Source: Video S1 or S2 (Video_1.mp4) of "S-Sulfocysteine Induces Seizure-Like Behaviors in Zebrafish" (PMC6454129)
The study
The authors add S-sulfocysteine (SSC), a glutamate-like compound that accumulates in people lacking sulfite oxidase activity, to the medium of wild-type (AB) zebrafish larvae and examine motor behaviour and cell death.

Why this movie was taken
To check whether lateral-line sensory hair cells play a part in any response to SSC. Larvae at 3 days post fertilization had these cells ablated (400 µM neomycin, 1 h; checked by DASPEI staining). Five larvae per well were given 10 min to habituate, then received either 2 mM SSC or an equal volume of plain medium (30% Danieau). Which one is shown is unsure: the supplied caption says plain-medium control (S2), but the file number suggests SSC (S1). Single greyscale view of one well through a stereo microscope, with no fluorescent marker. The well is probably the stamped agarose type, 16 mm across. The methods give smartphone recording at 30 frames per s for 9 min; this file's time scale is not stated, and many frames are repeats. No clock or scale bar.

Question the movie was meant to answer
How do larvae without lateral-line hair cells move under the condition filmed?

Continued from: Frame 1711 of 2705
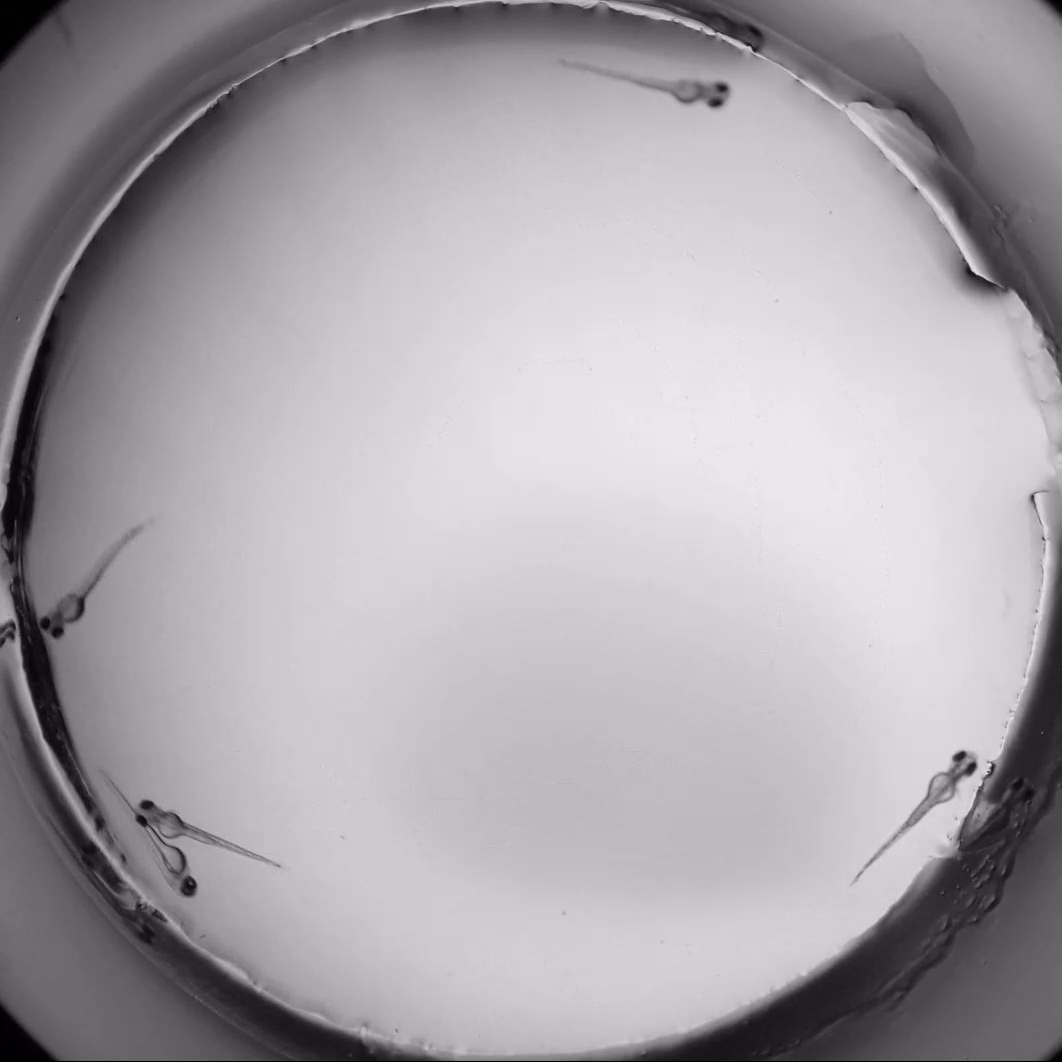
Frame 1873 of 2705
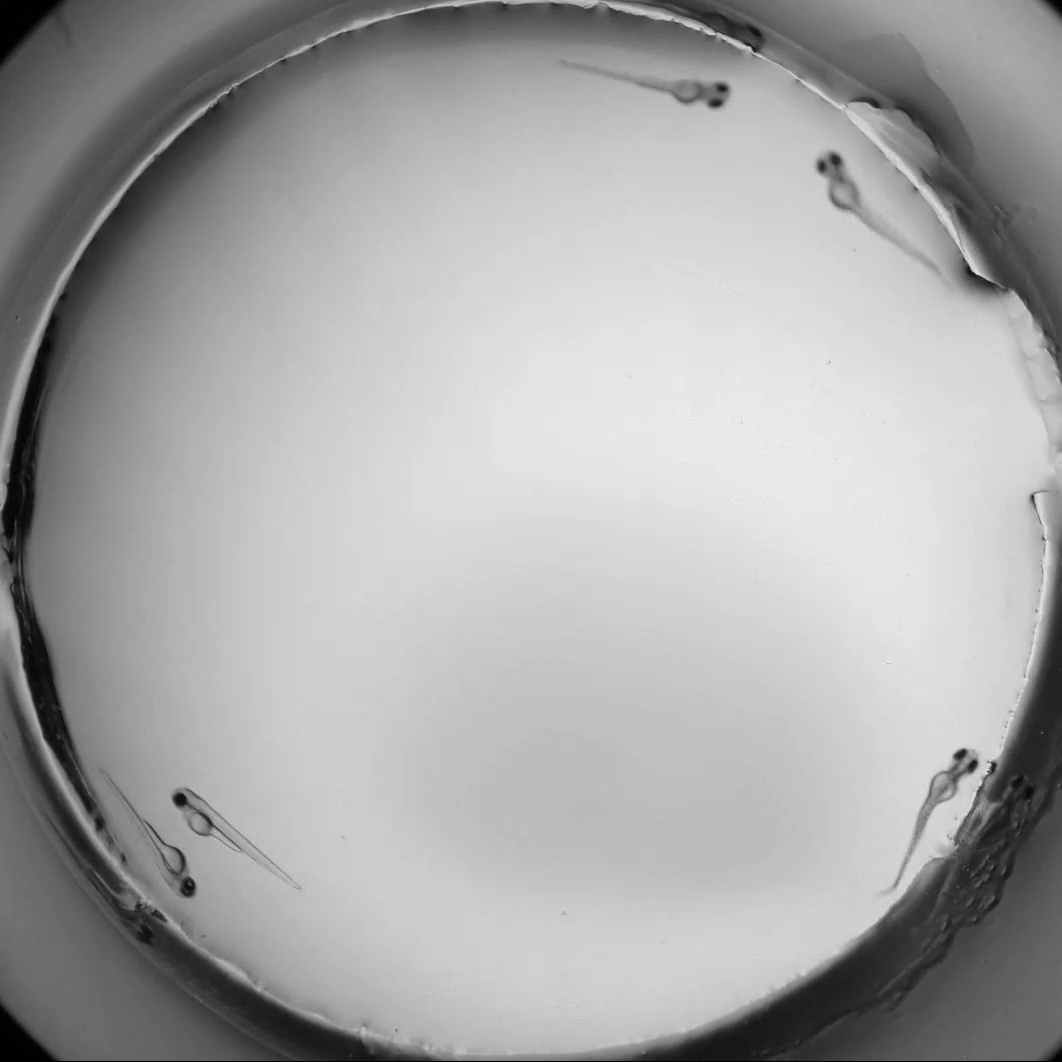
Locomotor drive rises again in the swimmer, so its wall-bound lull was a pause. It creeps to the crossed pair, tilts to show one eye, then rights itself and lies against them for many images. With its tail strongly curved it pushes between the two, bends hard around the wall-side member and leaves along the rim. It then covers about one and a half body lengths between successive images for several images, passing the fifth larva, and slows across the well, where its tail straightens as spinal output probably falls. Contact with the pair may have helped start this bout, but internal drive could explain it too.

As the swimmer wedges in, the upright pair member rolls to show one eye and shifts off its partner without a tail bend, then stays still, so it was probably pushed. The side-lying partner does not react.

The fifth larva flexes and straightens its tail in place both before and after the swimmer passes, so these weak bursts do not depend on the passage. The last larva stays still. Without sustained coiling, either treatment fits; if ablation worked, the swim does not need lateral-line hair cells.

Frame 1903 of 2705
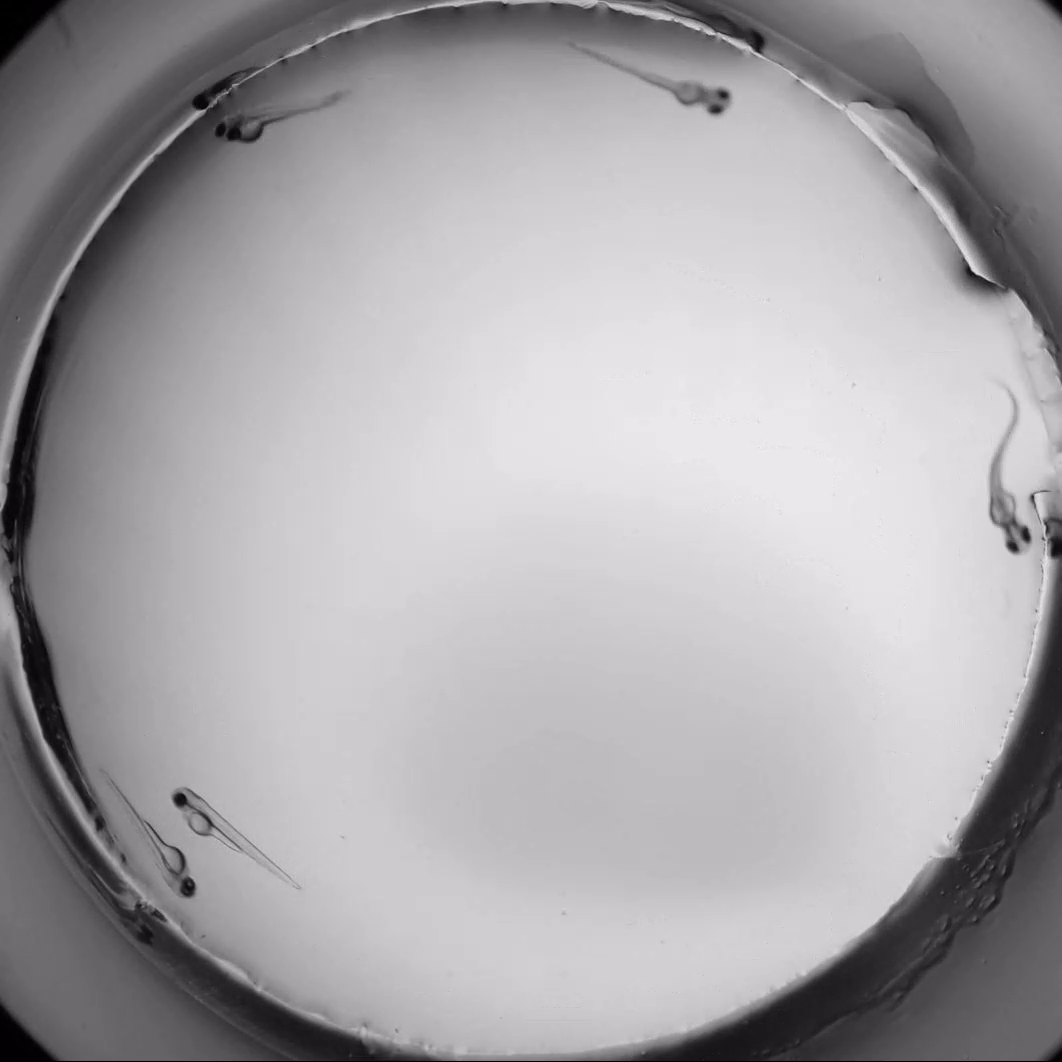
Locomotor drive now appears in the fifth larva as well, so the strong swimming is not limited to one animal. After its weak tail flexes, it covers more than two body lengths along the rim within one sampling step, then slows as its head reaches the tail of the resting swimmer, which has meanwhile rolled to show one eye.

The swimmer leaves in the next step. Touch on its tail, sensed by Rohon-Beard neurons, probably triggered this, although spontaneous drive remains possible. It meets the last larva head to head, then continues along the rim. The last larva pivots only slightly and then holds still, more like a passive push than a swim.

The fifth larva rests with a straight tail after its neighbour has gone, then nearly reverses heading and moves more than a body length, its tail S-bent. That later turn has no larva nearby to trigger it, so internal drive or wall touch is likelier. The pair stays still. Without convulsions, either treatment fits; if ablation worked, a touch-linked departure would not need lateral-line hair cells.

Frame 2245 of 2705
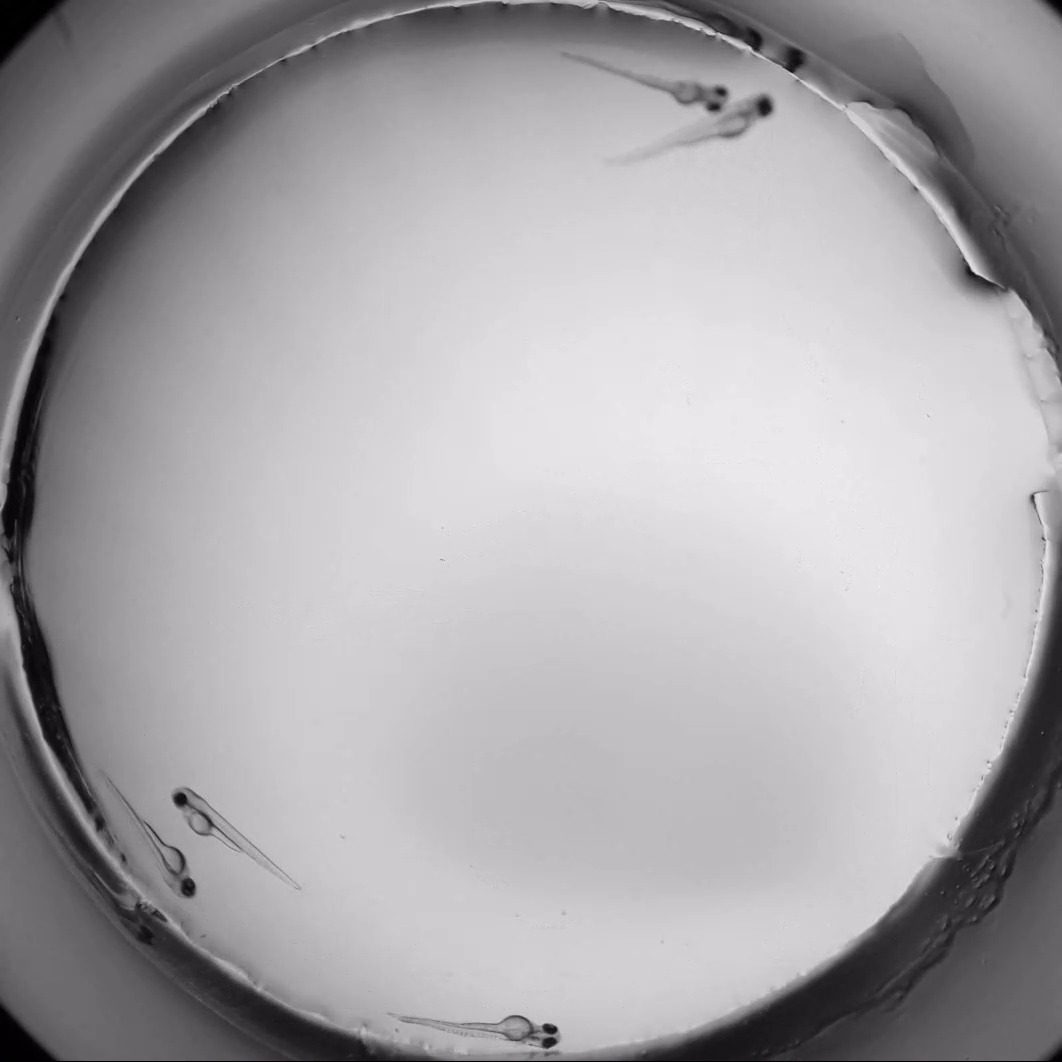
Locomotor drive stays high in the swimmer, which circles the well, while the fifth larva makes one fast swim and then turns slowly in place. Early on, the fifth larva slows along the rim, reverses heading again and covers almost three body lengths between successive images, with no neighbour close enough to trigger it. By the next image it has stopped head to head with the last larva. It then stays there and pivots through roughly a right angle, mostly late, its tail curving now and then, which probably reflects weak asymmetric trunk contractions. The last larva barely moves, so this contact evokes no escape.

The swimmer meanwhile follows the rim past the pair, pauses, noses into the wall and leaves it across open water, its tail bent through about a right angle. It then drifts slowly and nearly straight toward the opposite side, rolling between one visible eye and two, turns along the rim, passes the pair again and ends almost where the loop began. It circles the same way as in its earlier loops, which fits a left-right bias in brainstem steering or guidance by the wall. The strong bend belongs to a travelling larva, so it is no evidence of convulsive coiling.

The pair ignores both close passes. Drive remains individual, fitting either treatment; if ablation worked, such looping swims do not need lateral-line hair cells.

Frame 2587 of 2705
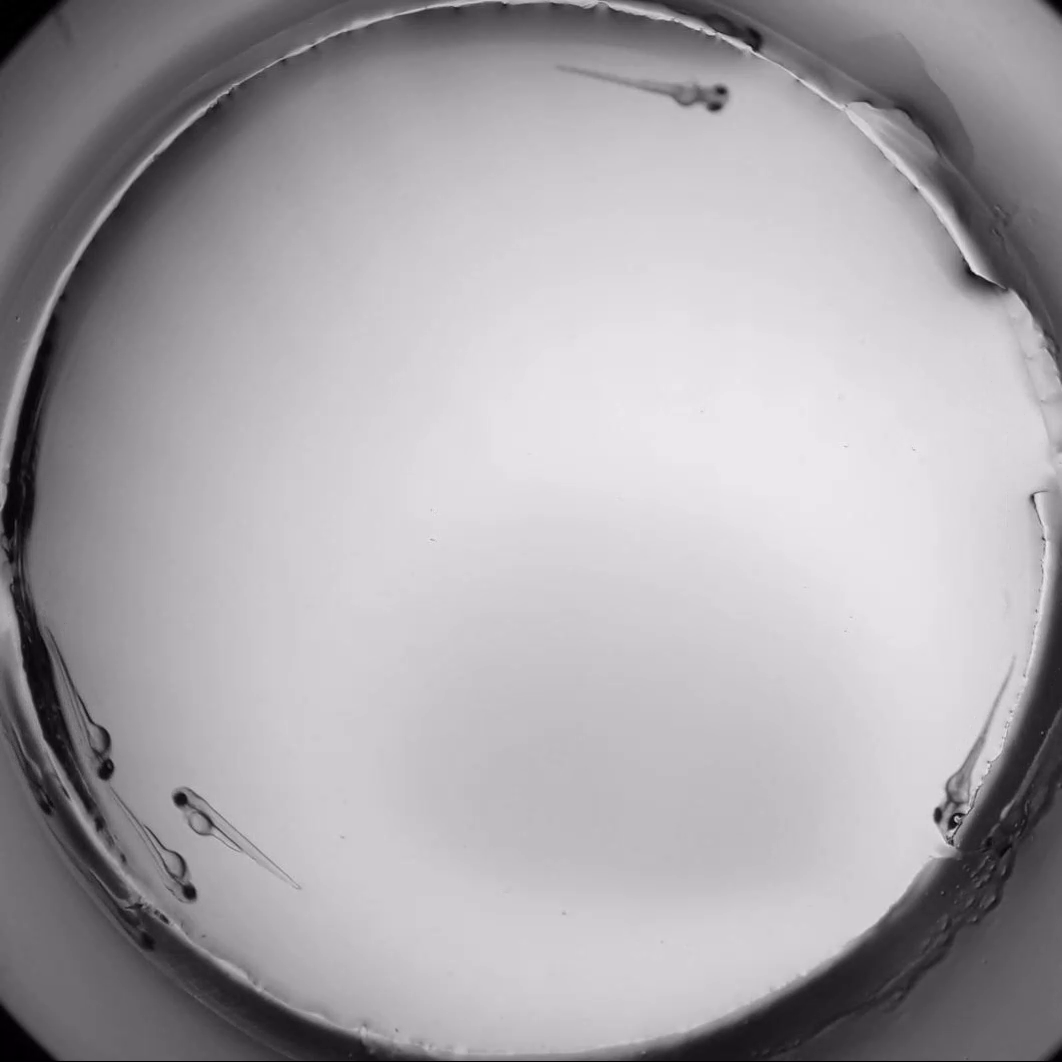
Locomotor drive stays strong in the swimmer and rises in the larva that had been pivoting beside the last larva. This second larva leaves that neighbour early, pauses more than a body length along the rim, then resumes with gently curved tail strokes. It moves slightly more than a body length in each of the last two steps and ends head-on to the wall, its tail straighter. Spinal output thus seems to come in moderate bouts.

The swimmer covers several body lengths to meet it head to head, tilted. It then passes both that larva and the last one and follows the rim around to the pair. The meeting triggers no immediate escape, and the second larva's later departure is probably internally driven. The last larva's tail swings slightly and largely returns, as a passing wake could cause.

The two swimmers circle in opposite directions, so a shared water current is an unlikely driver. The pair stays still. There is no convulsive coiling, and either treatment fits; if ablation worked, prolonged wall-following does not need lateral-line hair cells.

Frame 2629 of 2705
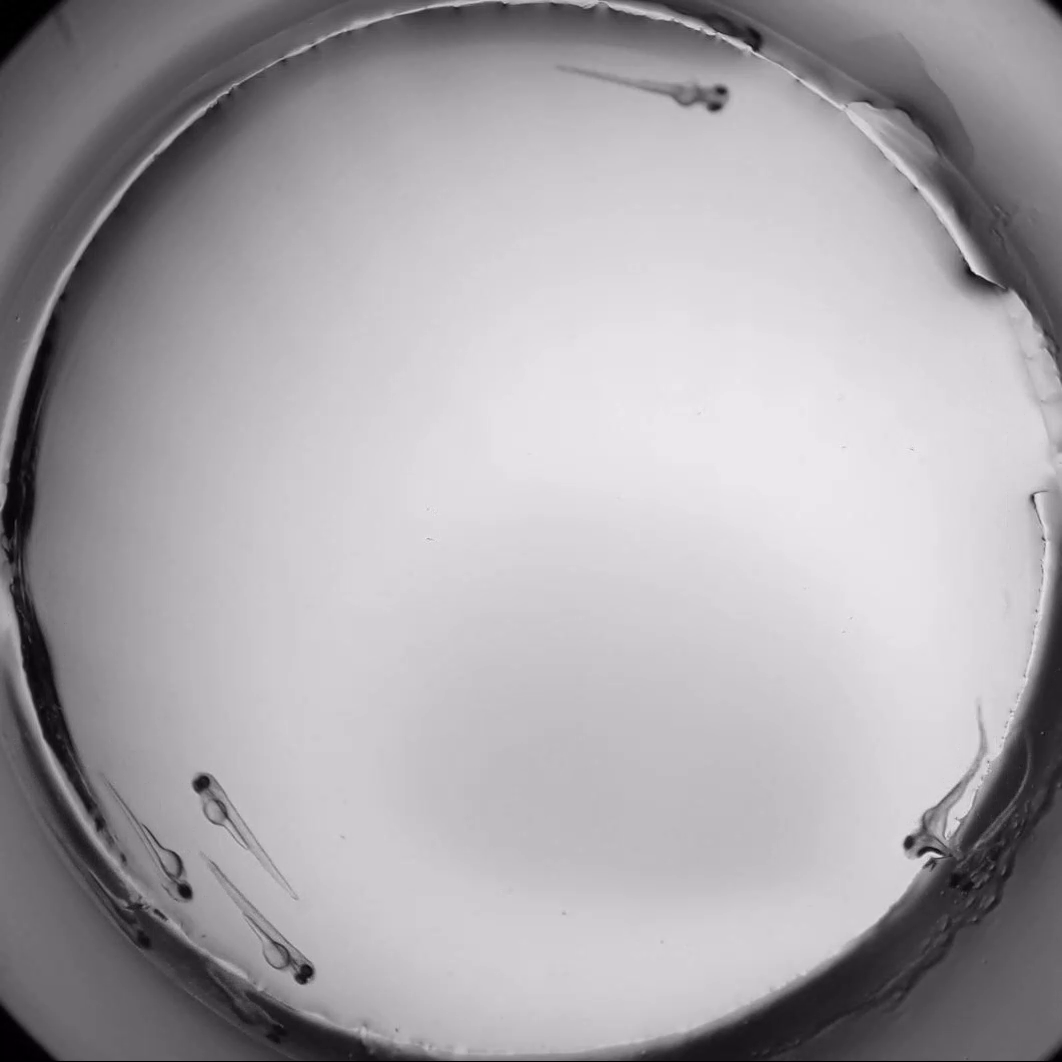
The swimmer's locomotor drive persists through obstruction by the pair. It arrives tilted with a nearly straight tail, then rolls upright to show both eyes as it wedges between them. There its tail bends strongly, straightens and bends again while it slowly works past the wall-side member's head. It advances most of a body length in the final step and ends beyond the pair with its tail straight. Repeated spinal bursts probably supply this thrust, with contact limiting it at first; touch may also reinforce the bursts.

The wall-side pair member barely moves, while its partner rotates slightly without a clear tail bend, so it was probably pushed. Both now show one eye, and even prolonged contact evokes no escape.

The second larva pivots slightly against the wall and edges along it, its straight tail becoming S-bent, as weak spinal bursts would produce. The last larva stays still. Without sustained coiling, either treatment still fits; if ablation worked, pushing through this contact does not need lateral-line hair cells.

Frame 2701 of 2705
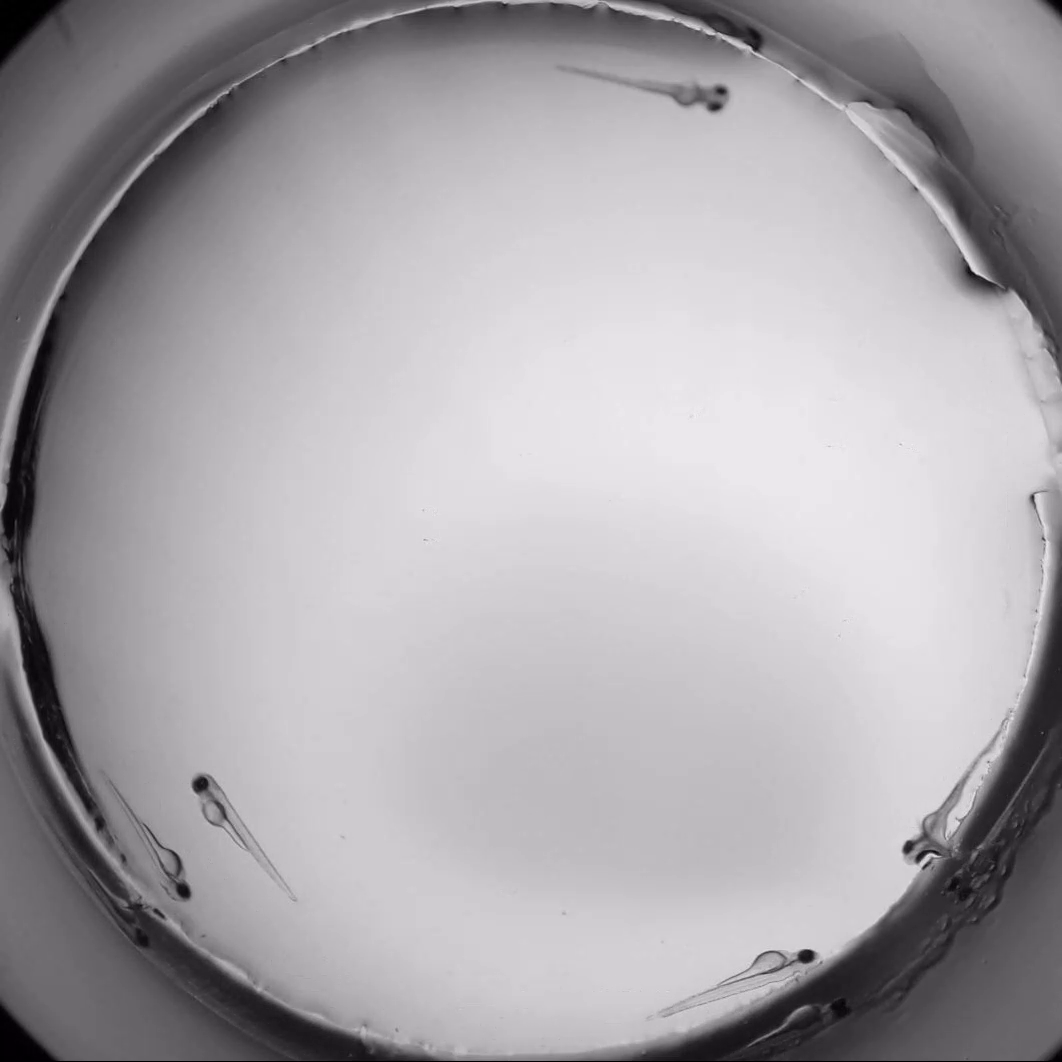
The swimmer's locomotor drive persists to the end of the movie, but at a gentler pace, as successive modest bouts rather than the earlier crossings of the well. It leaves the pair with a curved tail, follows the rim, and straightens. It then nearly stalls with its head angled into the wall and its tail strongly hooked. Its trunk straightens as it turns off the wall, and its largest advance follows, about two-thirds of a body length between successive images, so a trunk contraction probably freed it, and touch may have helped trigger this. It ends tilted, one eye showing, so balance remains unsteady.

The second larva straightens its tail, bends it once more and straightens it again while its head stays pinned at the wall, as weak spinal bursts against an obstacle would produce. The pair and the last larva stay still.

Overall, if ablation worked, swimming, steering and righting do not require lateral-line hair cells. The uneven, waxing and waning activity, without sustained coiling in these images, cannot identify SSC or plain medium without the matched recording.

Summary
The larvae swam by contracting the trunk muscles alternately, in long bursts separated by rest, which fits the infrequent, long burst swimming reported at 2 to 3 days (PMC7029186). The time scale is unknown, so times are frame numbers. At frame 1, five nearly straight larvae rested, four along the wall. One then followed the rim half-way round, crossed open water and ran into the central larva, which swam to the wall (86 to 106). By 649 all five had gathered along one stretch. A near-reversal and fast swim followed by 679, then a departure of about four body lengths between successive images as a swimmer drew alongside (726 to 731). Departures near 1003 were staggered, not synchronous. One larva crossed open water alone (1046 to 1056), and another made three loops in the same direction by 1266. Swimming waned by 1459, returned by 1621, waned by 1711 and rose again by 1873, so drive fluctuated rather than climbing steadily. The swimmer, traceable through most of the movie, circled on, pushed between the pair by 2629 and slowed to modest bouts by 2701. The wall-side pair member barely moved from about 626, and one vigorous larva fell silent after 1316.

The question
Partly answered. If ablation worked, larvae without lateral-line hair cells swim in uneven, intermittent bursts: they start, stop, steer along walls, cross open water (86, 1051, 1116 to 1266), turn sharply (676) and right themselves (816, 1015). Several departures or turns coincided with a neighbour's arrival (86, 726, 1001, 1566), so touch responses probably survive, but much contact evoked nothing (436 to 616, 701 to 716, 1081 to 1111, 2596 to 2621). No sustained coiling appeared, although brief events could fall between images. The movie cannot show whether SSC provokes movement without these cells: the treatment is uncertain, DASPEI staining is not shown, and there is no matched recording or pre-treatment baseline. Ablation may also be incomplete, since some hair cells resist neomycin at 3 days (PMC8625531). Vigorous swimming in a few larvae could reflect SSC or individual arousal.

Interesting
1. Drive differed between larvae and switched within one: the same swimmer kept crossing the well, the wall-side pair member ignored repeated contact from 626 on, and a larva that had crossed open water twice stayed still from 1321 to the end. Arousal state, touch habituation or neomycin toxicity could explain this. I am confident of the difference, but a few encounters (621, 726) leave some identities uncertain. Track marked larvae and test touch responses before and after neomycin.

2. Several larvae tilted to show one eye, then righted themselves (816, 1015, 1556, 2606). Immature balance with an uninflated swim bladder is likely, but inner-ear damage or SSC is possible. I am confident of the tilting, but not its cause. Compare vestibulo-ocular reflexes and inner-ear hair cells in untreated, neomycin-only and neomycin-plus-SSC larvae, and repeat after swim-bladder inflation.

3. The main swimmer circled one way early (361 to 436), but after about 791 its circuits all ran the other way, including loops clear of the wall (1116 to 1266, 1566 to 1586, 2071 to 2081), while another larva went both ways, so a shared current is unlikely. Lasting individual left or right looping is known in larval zebrafish searching for light, through a habenula and posterior tuberculum circuit (PMC8685292); whether that circuit acts here is a guess. Confidence in the bias is moderate. Track single larvae in round and large square wells, in light and darkness.

